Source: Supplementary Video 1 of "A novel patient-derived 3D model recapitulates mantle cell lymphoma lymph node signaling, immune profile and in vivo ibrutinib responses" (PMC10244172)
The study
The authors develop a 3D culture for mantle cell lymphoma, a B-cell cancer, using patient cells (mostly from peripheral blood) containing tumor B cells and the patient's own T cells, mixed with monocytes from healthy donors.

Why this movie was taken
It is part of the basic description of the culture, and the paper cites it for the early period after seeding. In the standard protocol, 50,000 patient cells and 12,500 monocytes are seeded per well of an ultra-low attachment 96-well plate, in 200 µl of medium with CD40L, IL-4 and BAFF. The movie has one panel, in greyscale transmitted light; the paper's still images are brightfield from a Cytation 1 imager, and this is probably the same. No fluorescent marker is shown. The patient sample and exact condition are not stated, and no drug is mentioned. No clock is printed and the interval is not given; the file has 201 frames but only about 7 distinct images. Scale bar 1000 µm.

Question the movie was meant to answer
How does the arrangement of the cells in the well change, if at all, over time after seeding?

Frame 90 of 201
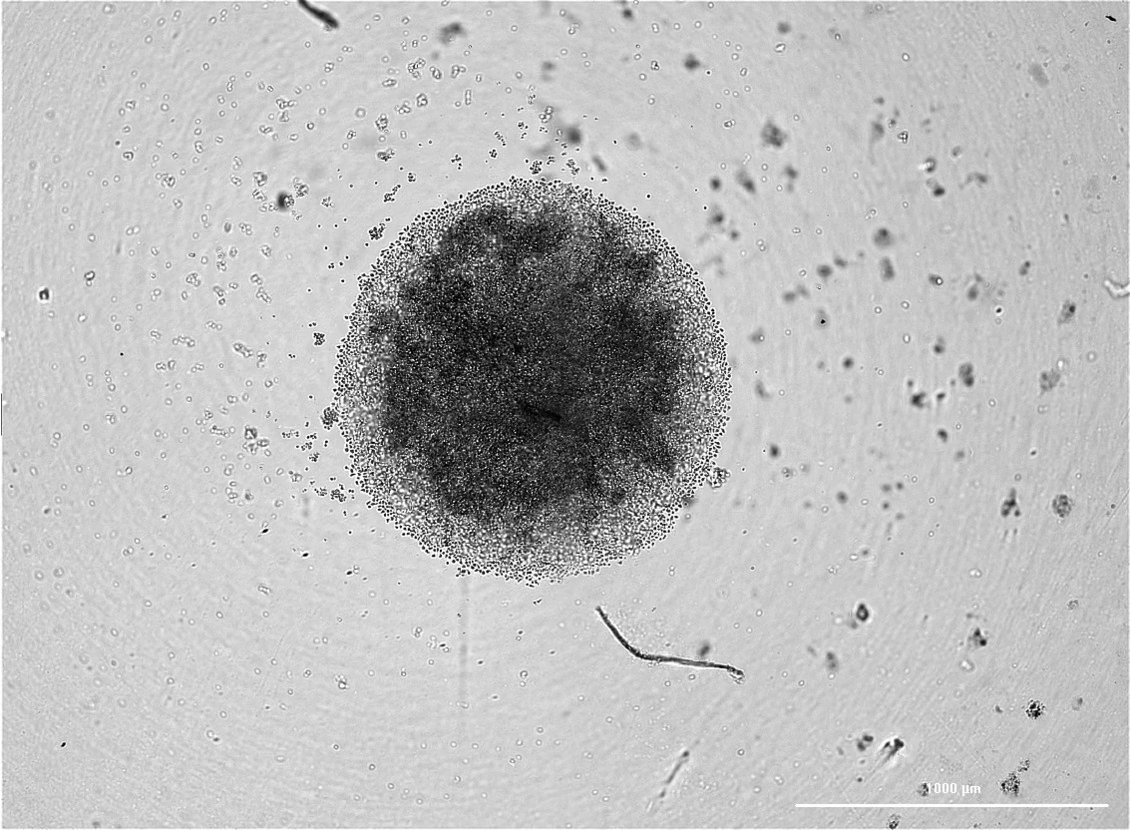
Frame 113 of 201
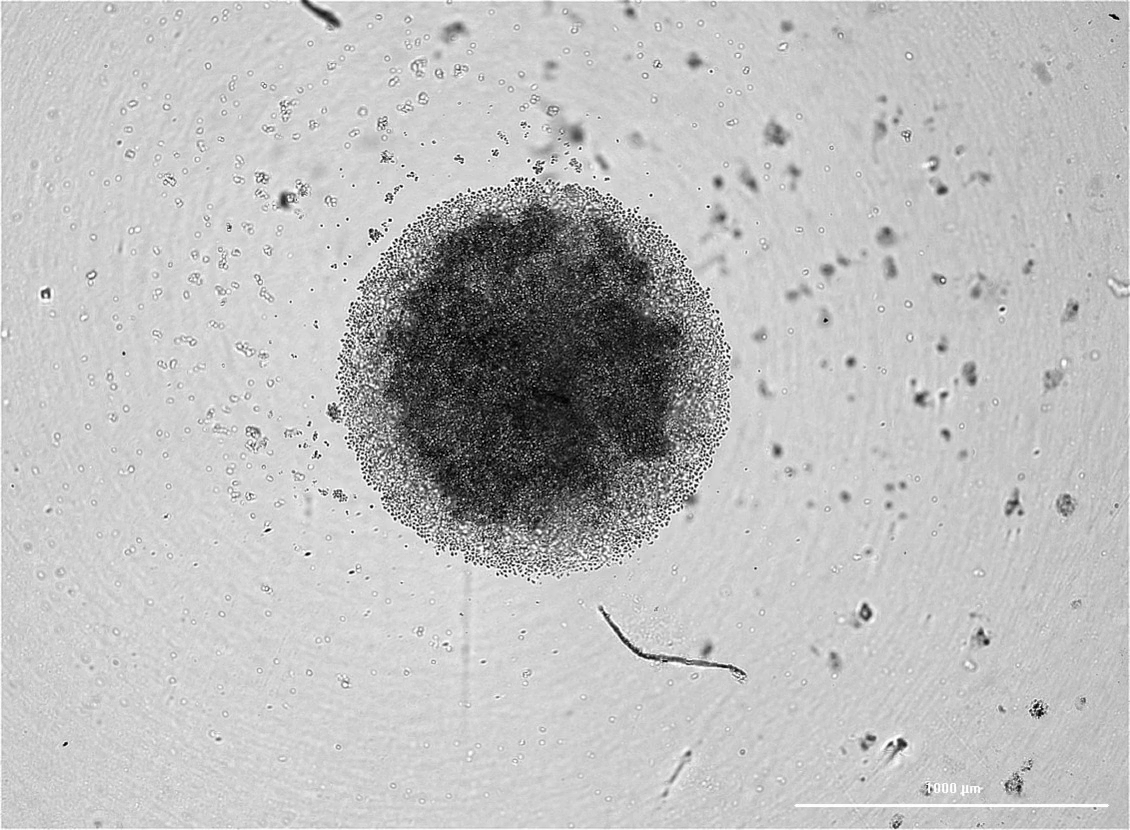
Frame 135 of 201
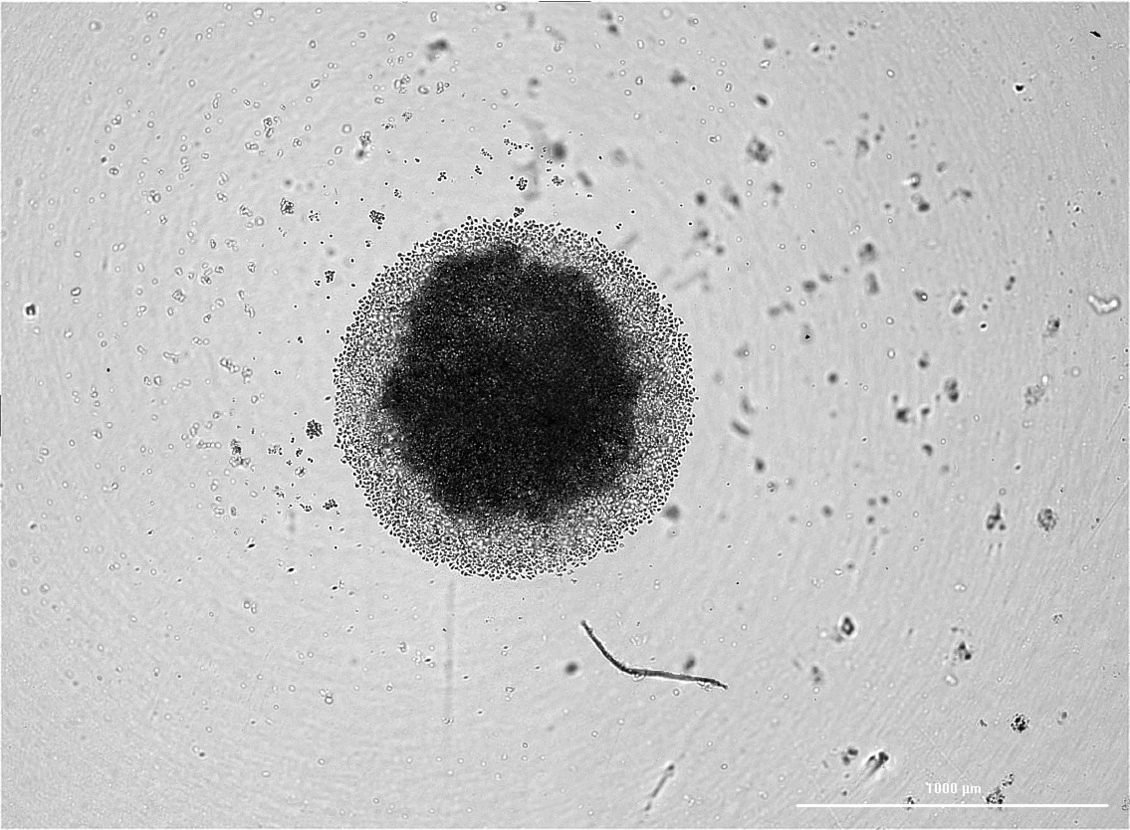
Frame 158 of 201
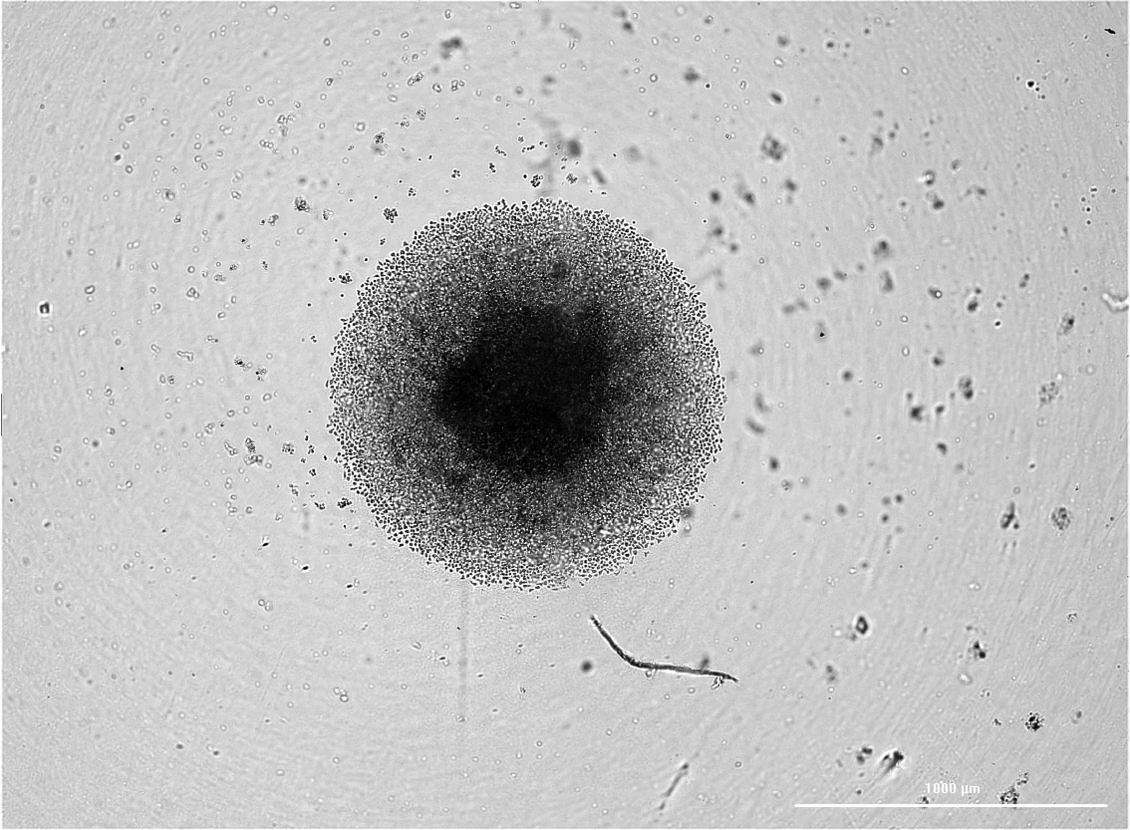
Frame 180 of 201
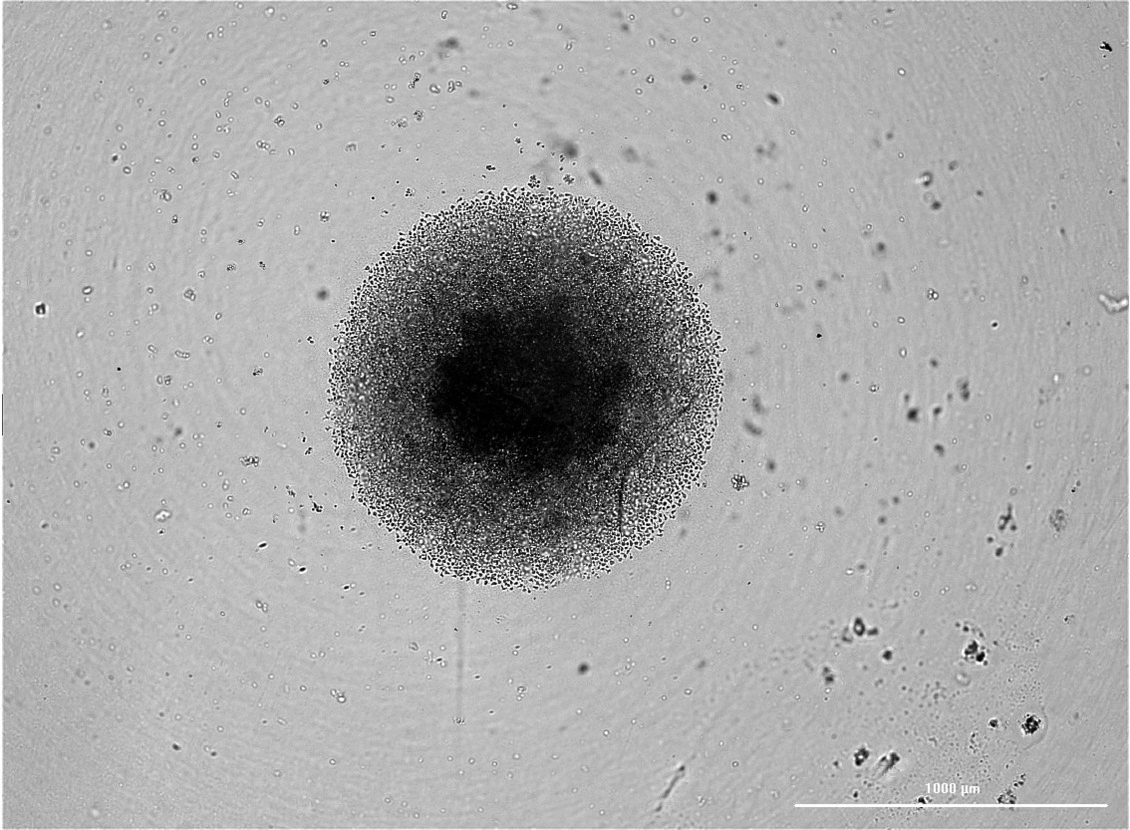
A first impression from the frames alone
The core condenses while the outer sheet spreads, after both had contracted together. Up to frame 135 the core and outer disc narrow together (core about 0.85 mm, disc about 1.16 mm). At the next image shown, the core is about 0.57 mm and more opaque, while the disc is back to about 1.27 mm. One contractile or adhesive process acting on all cells should move both boundaries the same way. Opposite motion suggests two populations or two states: strongly cohesive cells tightening at the centre, and cells that have lost or never gained strong adhesion moving outward. The widths are seen in the frames. Differences in adhesion, motility or B/T/monocyte identity are inference. Fluid disturbance or unseen changes in depth are live alternatives.

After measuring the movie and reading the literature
Dense core shrinks while loose lymphoma disc re-expands
In the one well filmed, between two consecutive pictures the dark centre of a lymphoma cell disc became smaller and denser while its loose outer layer widened by about 8%, only back to its earlier width; why this happened was not tested.

Untested first: there is one well, no replicate movie, no cell label and no depth or adhesion test, so the cause cannot be decided.

The movie shows one well of mantle cell lymphoma cells as nine stills. The supplement says patient MCL1, day 1 to day 7, every 12 h; that needs thirteen images, so the real gaps are uncertain.

The observation holds, in 1 of 8 intervals. From frame 135 to 158 the disc widens from 1180 to 1274 µm while the opaque core shrinks from 769 to 591 µm. Rim out and core edge in occur together in 24 of 24 sectors. Debris changes scale by only 0.1%, so this is not zoom. The result depends on what is called core: at OD 0.5 or above the edge moves in (21-24 of 24 sectors), at OD 0.3 it moves out (19 of 24). The centre darkens, the old core margin clears and the sheet gains material.

Three results narrow the claim. Skipping frame 135, the rim has not moved since frame 113 (3 sectors out, 7 in), while the core edge still moves inward in 22 of 24 sectors at OD 0.5 and 18 of 24 at OD 0.6. The durable change is core condensation; the spreading is recovery from a one-image dip. In the next interval both boundaries drift slightly outward. And the two steps around 135 carry the largest field shifts, about 75 and 45 µm, suggesting the plate was moved. Strong flow is disfavoured because floor debris and the long fibre stay put at 135-158.

The best reading (about 40%) is a cohesive core that tightens while loosely held cells settle back to their footprint, perhaps helped by growth, which the paper shows at day 7 under cytokines. A handling transient (about 30%) explains the rim dip; cells leaving the core (about 20%) explain the cleared margin. Opposite motion does not require two cell types, and MCL1 is nearly all B cells at day 7.

The source paper does not describe the divergence, though its stills show cores in paler discs; Figures 3-6 contain no images of it. Nearest in print, CLL spheroids have a dense adherent core and a loose detaching edge, with core/total area plotted over time. Left as new is only a falling ratio, about 42% to 22%, in one well with no drug mentioned. It deserves a replicate, no more.

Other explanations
1) HANDLING OR A ONE-IMAGE TRANSIENT AT 135 (about 30%). For: rim width is anomalous only at 135 (24/24 sectors in, then 24/24 out, net -5 µm), and the two largest field shifts bracket it. A day-3 drug step exists in the drug assay but is not stated for this well. Against: 2% of 49 tracked debris pieces shifted more than 10 px at 135-158; the long fibre stayed until 158 and is at or under the disc only by 180, when disc and core hardly changed; the opaque core persists. Strong flow is disfavoured, gentle tilting or settling is not. It explains the rim better than the core.
2) THE CORE SHEDS ITS OUTER SHELL INTO THE SHEET (about 20%). For: the 300-400 µm ring lightens while 400-600 µm darkens. Against: the centre darkens too; no cell can be tracked at this interval.
3) DEPTH OR FOCUS (about 7%). Z-stack projection (n=5), so opacity is not cell number and a thickening or folding core looks smaller and darker. Against: rim sharpness and debris scale are stable.
4) SORTING OF B CELLS, T CELLS OR MONOCYTES AS THE SOLE CAUSE (about 3%). No label. MCL1 is almost entirely B cells at day 7 (Fig. S1E), so a wide core of only T cells or monocytes is unlikely; monocyte-nucleated B-cell cohesion remains possible.

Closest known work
NEAREST: PMC10448932 (opened). CLL spheroids in ultra-low attachment plates, imaged every 12 h; core area plotted as a percentage of total area as a proxy for cell-cell adhesion, with a dense core of adherent cells and low-density outer regions of detaching cells. Same: core versus loose edge, with a ratio that changes over time. Differs: there the core expands to about 70% with proliferation, less (30-40%) with a BTK inhibitor; in this single MCL well, with no drug mentioned, the ratio falls from about 42% to 22%. LEFT AS NEW: only that falling ratio with opposite motion, in 1 of 8 intervals of one well.
PMC11636880 (opened): same group's follicular lymphoma discs, clustering within 12 h, with 'darker dense proliferation cores'. Differs: no opposite motion in the passages read.
PMC10244172: source, opened.
PMC7788919 (abstract only): ES cell aggregates sorting by adhesion; conceptual resemblance only.

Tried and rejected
Magnification or stage drift: rejected. Different well or spliced frame: rejected, same debris, fibre and scratch. Strong flow at 135-158: disfavoured. Gross defocus: disfavoured. Rim cell enlargement as sole driver: no clear spacing change. Total optical density as cell count: not used, 3-6% of disc pixels are near black at 135-180. First texture outline included loose clumps, replaced by circle fit. Otsu split labels part of the graded sheet as core at 158 (864 µm, so 840 to 864, no shrinkage) and was not used, but it agrees with the low-threshold result. First sector rim trace had failures and outliers, replaced. Other literature searches gave no closer match.

